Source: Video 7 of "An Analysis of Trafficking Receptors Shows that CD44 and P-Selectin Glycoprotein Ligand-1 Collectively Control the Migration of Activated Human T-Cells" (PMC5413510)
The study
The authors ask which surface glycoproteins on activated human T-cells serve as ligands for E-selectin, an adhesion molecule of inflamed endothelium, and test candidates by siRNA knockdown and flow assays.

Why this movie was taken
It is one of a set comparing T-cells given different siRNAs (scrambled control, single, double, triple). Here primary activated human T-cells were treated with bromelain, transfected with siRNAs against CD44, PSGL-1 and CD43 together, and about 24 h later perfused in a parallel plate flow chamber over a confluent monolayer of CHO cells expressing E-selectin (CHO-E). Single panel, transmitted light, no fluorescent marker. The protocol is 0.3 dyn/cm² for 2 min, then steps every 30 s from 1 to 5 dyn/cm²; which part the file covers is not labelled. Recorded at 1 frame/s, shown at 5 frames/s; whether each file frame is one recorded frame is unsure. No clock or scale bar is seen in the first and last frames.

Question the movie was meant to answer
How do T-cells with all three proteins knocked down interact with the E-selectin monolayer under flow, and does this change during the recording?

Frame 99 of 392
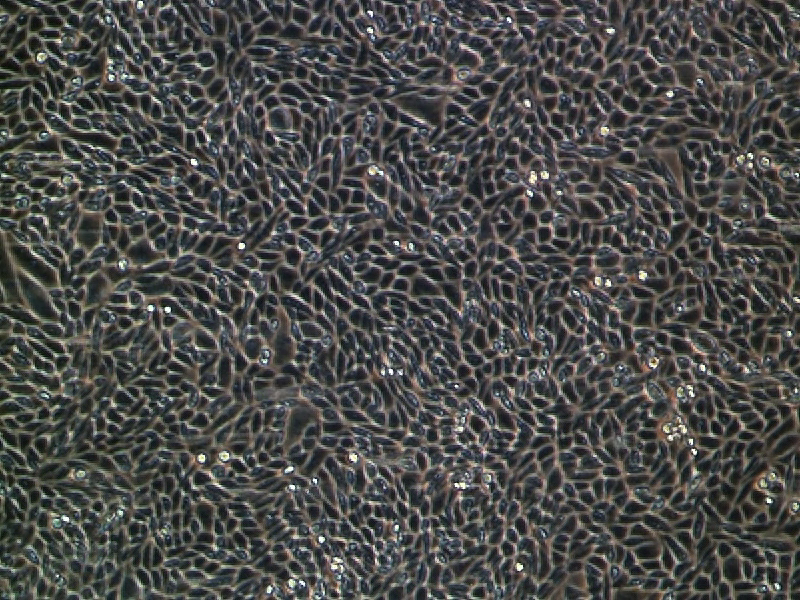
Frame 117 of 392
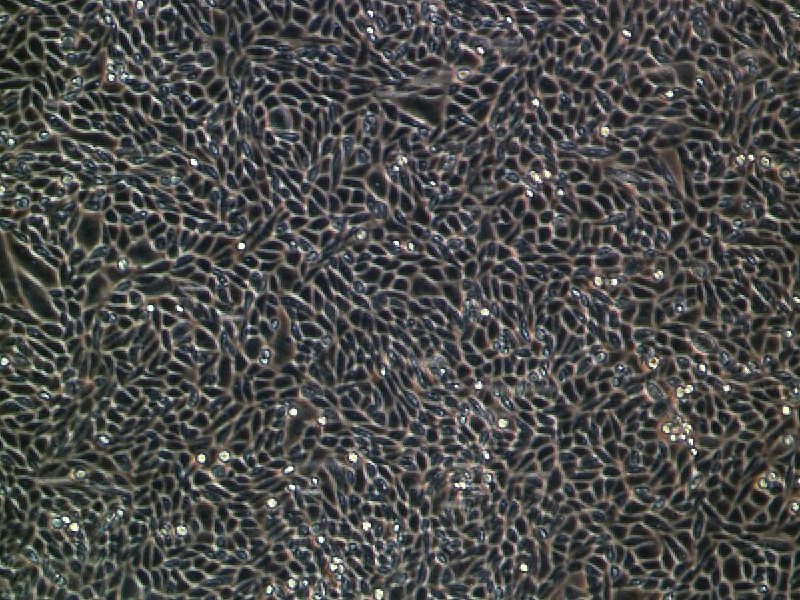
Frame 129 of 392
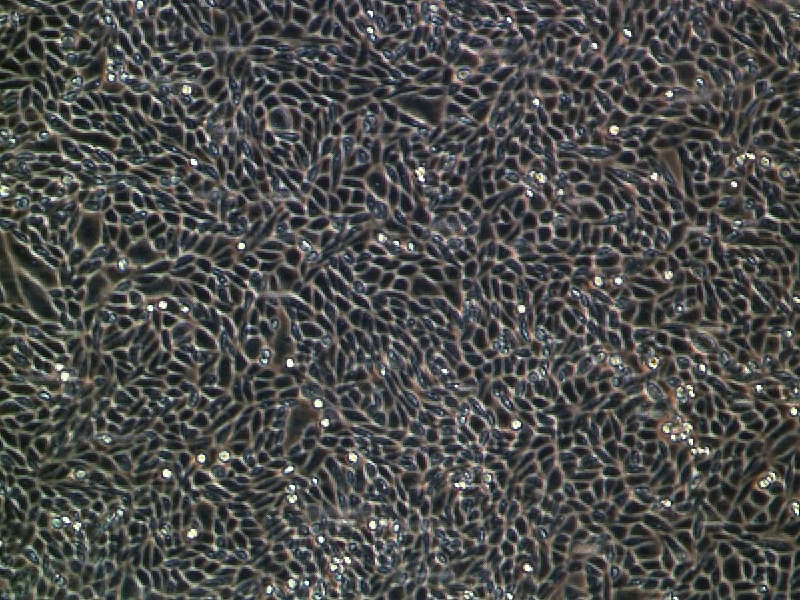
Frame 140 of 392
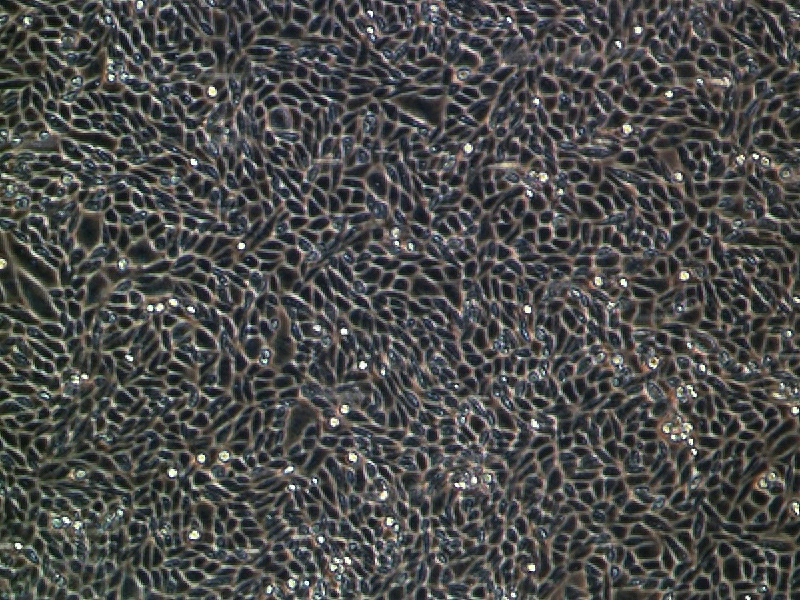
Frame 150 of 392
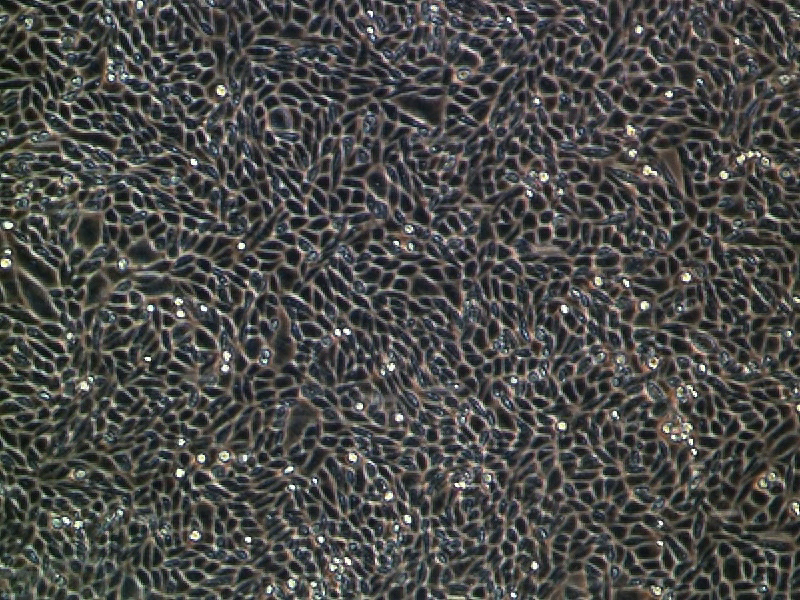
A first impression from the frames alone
One T-cell seems to roll through every drag increase with only a modest speed-up, pointing to braking within a cell. Seen: a bright cell absent at frame 79 sits just ahead of the pre-existing round cell at 99. It can be followed sheet to sheet to 392, covering roughly 17 cell diameters in all. By eye it gains about 3 diameters from 99 to 182, about 1 from 182 to 212, then about 1.5, 2 and 2.5 in the next three 30-frame windows, and stays near 2-2.5 per window to the end. Its speed therefore rises about two- to threefold and levels off after about 272, while the anchored cells keep tilting further. A second small roller further downstream also creeps slowly from about 237 to 336 without a sustained acceleration. Established: selectin rolling can resist shear through catch bonds, more bonds and tethers. Inference: the summary left adaptation and selection of strong cells unresolved. A single surviving cell that brakes under each new load cannot be explained by selection alone, and it does so after triple knockdown.

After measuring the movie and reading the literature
One rolling T-cell survives every flow increase
One T-cell treated to knock down three adhesion proteins rolls in jerks through every increase in flow; its speed first triples in step with the nominal force and then stays roughly level, but the level part is seen in this one cell only and is too noisy and too affected by neighbouring cells to show that the cell brakes itself.

The reader's cell is real and is one cell. It lands just downstream of a fixed round cell at frame 95 and is followed without a break to frame 392, 141 pixels or about 17 diameters. The feared mix-up does not occur: a second roller overtakes it at 222-225 and both pass an arrested cell at 315-335, but the spots stay separate.

It is, however, one cell. Eight tracks span frames 185 to 300; five hardly move, three roll, and only this one levels off and stays. The tests that would show braking (a pump record, known force after frame 332, many long-lived rollers, visible tethers) cannot be run on these files. The other five movies offer two comparable tracks in all.

The film contains its own clock. Flow begins near frame 62, and cells respond near 182, 212, 242, 272 and 361. With the published protocol I infer about one second per frame and 1 to 5 dyn/cm2 in frames 182-332.

On that clock the speed is 0.20, 0.39, 0.60, 0.64 and 0.79 pixels per second at nominal 1 to 5, then 0.61 and 0.71. The by-eye estimates were good. The first three values rise in proportion to force, which the reader named as a refutation. The later part is flatter, but its errors are 0.16-0.27, and there the cell is beside its neighbour and held behind the arrested cell before passing it. The neighbour goes fast, slow, fast, slow and is lost at the 361 step.

Some measurements favour braking. From 0.3 to 5 dyn/cm2 the speed only about doubles; fewer same cells speed up at later steps (0.79 falling to 0.27); and this cell surges at six of seven steps and is slower again by 20-30 s at four of seven. Pooled, about 44 of 69 cell-steps here are faster just after a step than later, but the mean difference includes zero. The CD44, PSGL-1 and double-knockdown movies lean the same way (18 of 25, about 20 of 32, 31 of 43); scrambled control gives 25 of 49, yet it too exceeds its own pseudo-step value, so a difference from control is not shown. Passive stretch would look the same.

Selection explains why this cell was noticed, not its speed within the track; the reader is right there. Knockdown is incomplete (Figure 4B).

In what I read, the paper and supplement give counts, not T-cell speeds. Sustained E-selectin rolling at rising shear (PMC8280113) and after CD44/PSGL-1 knockdown (PMC6770432) is already reported. Confirmed as a single-cell observation; braking unproven.

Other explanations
1. Genuine within-cell braking (more bonds, tethers, catch bonds), about 20%. For: the sub-proportional points above; A is faster in the 10 s after a step than before it at 6 of 7 steps (2 of 6 pseudo-steps), and faster at 0-10 than 20-30 s at 4 of 7 (1 of 6 pseudo-steps); pooled medians here 0.41 before, then 0.69, 0.40, 0.43 (69 cell-steps, 64% faster early). Against: A does the reverse at 242, 302 and 332 and is marginal at 182; pooled means fall only 0.91 to 0.78, interval -0.06 to 0.28; the final 20-30 s mean (0.78) stays above the pre-step mean (0.62), so braking is at most partial.
2. Passive mechanics, about 10%: a force step stretches attachments and tilts cells, then motion settles. For: an anchored cell shifts downstream at 361. Not separable from 1 at about 1 frame/s.
3. Shear not as nominal late in the file, about 5%. For: two windows after the described protocol end. Against: cells respond at 361 and anchored-cell displacement keeps rising (median of few cells).
4. Track joining different cells: excluded for A.
5. Survivor selection: explains why such a cell is seen, not the speed within one track. The reader is right on that narrow point.

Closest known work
Nearest opened: PMC8280113 (passages): KG1a leukaemic cells on E-selectin at 1-8 dyn/cm2 form tethers and slings at all shears, said to give slow, stable rolling. Same: E-selectin rolling sustained across rising shear. Differs: purified surface, labelled ligands, no triple knockdown, no same-cell ramp in the passages read.
PMC5413510 (source; passages opened): same movie, counts only.
PMC6770432 (passages opened): CD44/PSGL-1 double knockdown in U937 cuts recruitment on E-selectin by 43% without abolishing it and raises rolling speed; other ligands proposed. Differs: constant shear.
PMC4928115 (passages opened): neutrophils on P-selectin; breaking one tether gives a forward microjump. Resembles A's jumps; different selectin, cell and time scale.
PMC4960646 (abstract only): glycan classes in leukocyte adhesion. An older 'automatic braking' report is a lead from memory; two searches did not find it.
Left as new: one same-cell speed record through a shear ramp after triple siRNA in primary T-cells.

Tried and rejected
Identity swap with B or C (rejected). Drift and duplicated frames (rejected). Same-cell early/late comparison across movies: 5 cells here, 1 in Video 3, 1 in Video 6, none elsewhere, uninformative. Proportional rise at all steps: not met, A is level within error after 272. Multi-movie tracking returned nothing once and at first failed on Video 3 (drift, contrast) and Video 8 (flow right to left); redone after registration and flipping, Video 8 still too few tracks. Not run: pump record, independent-cell statistics, a positive control with a cell known to brake.

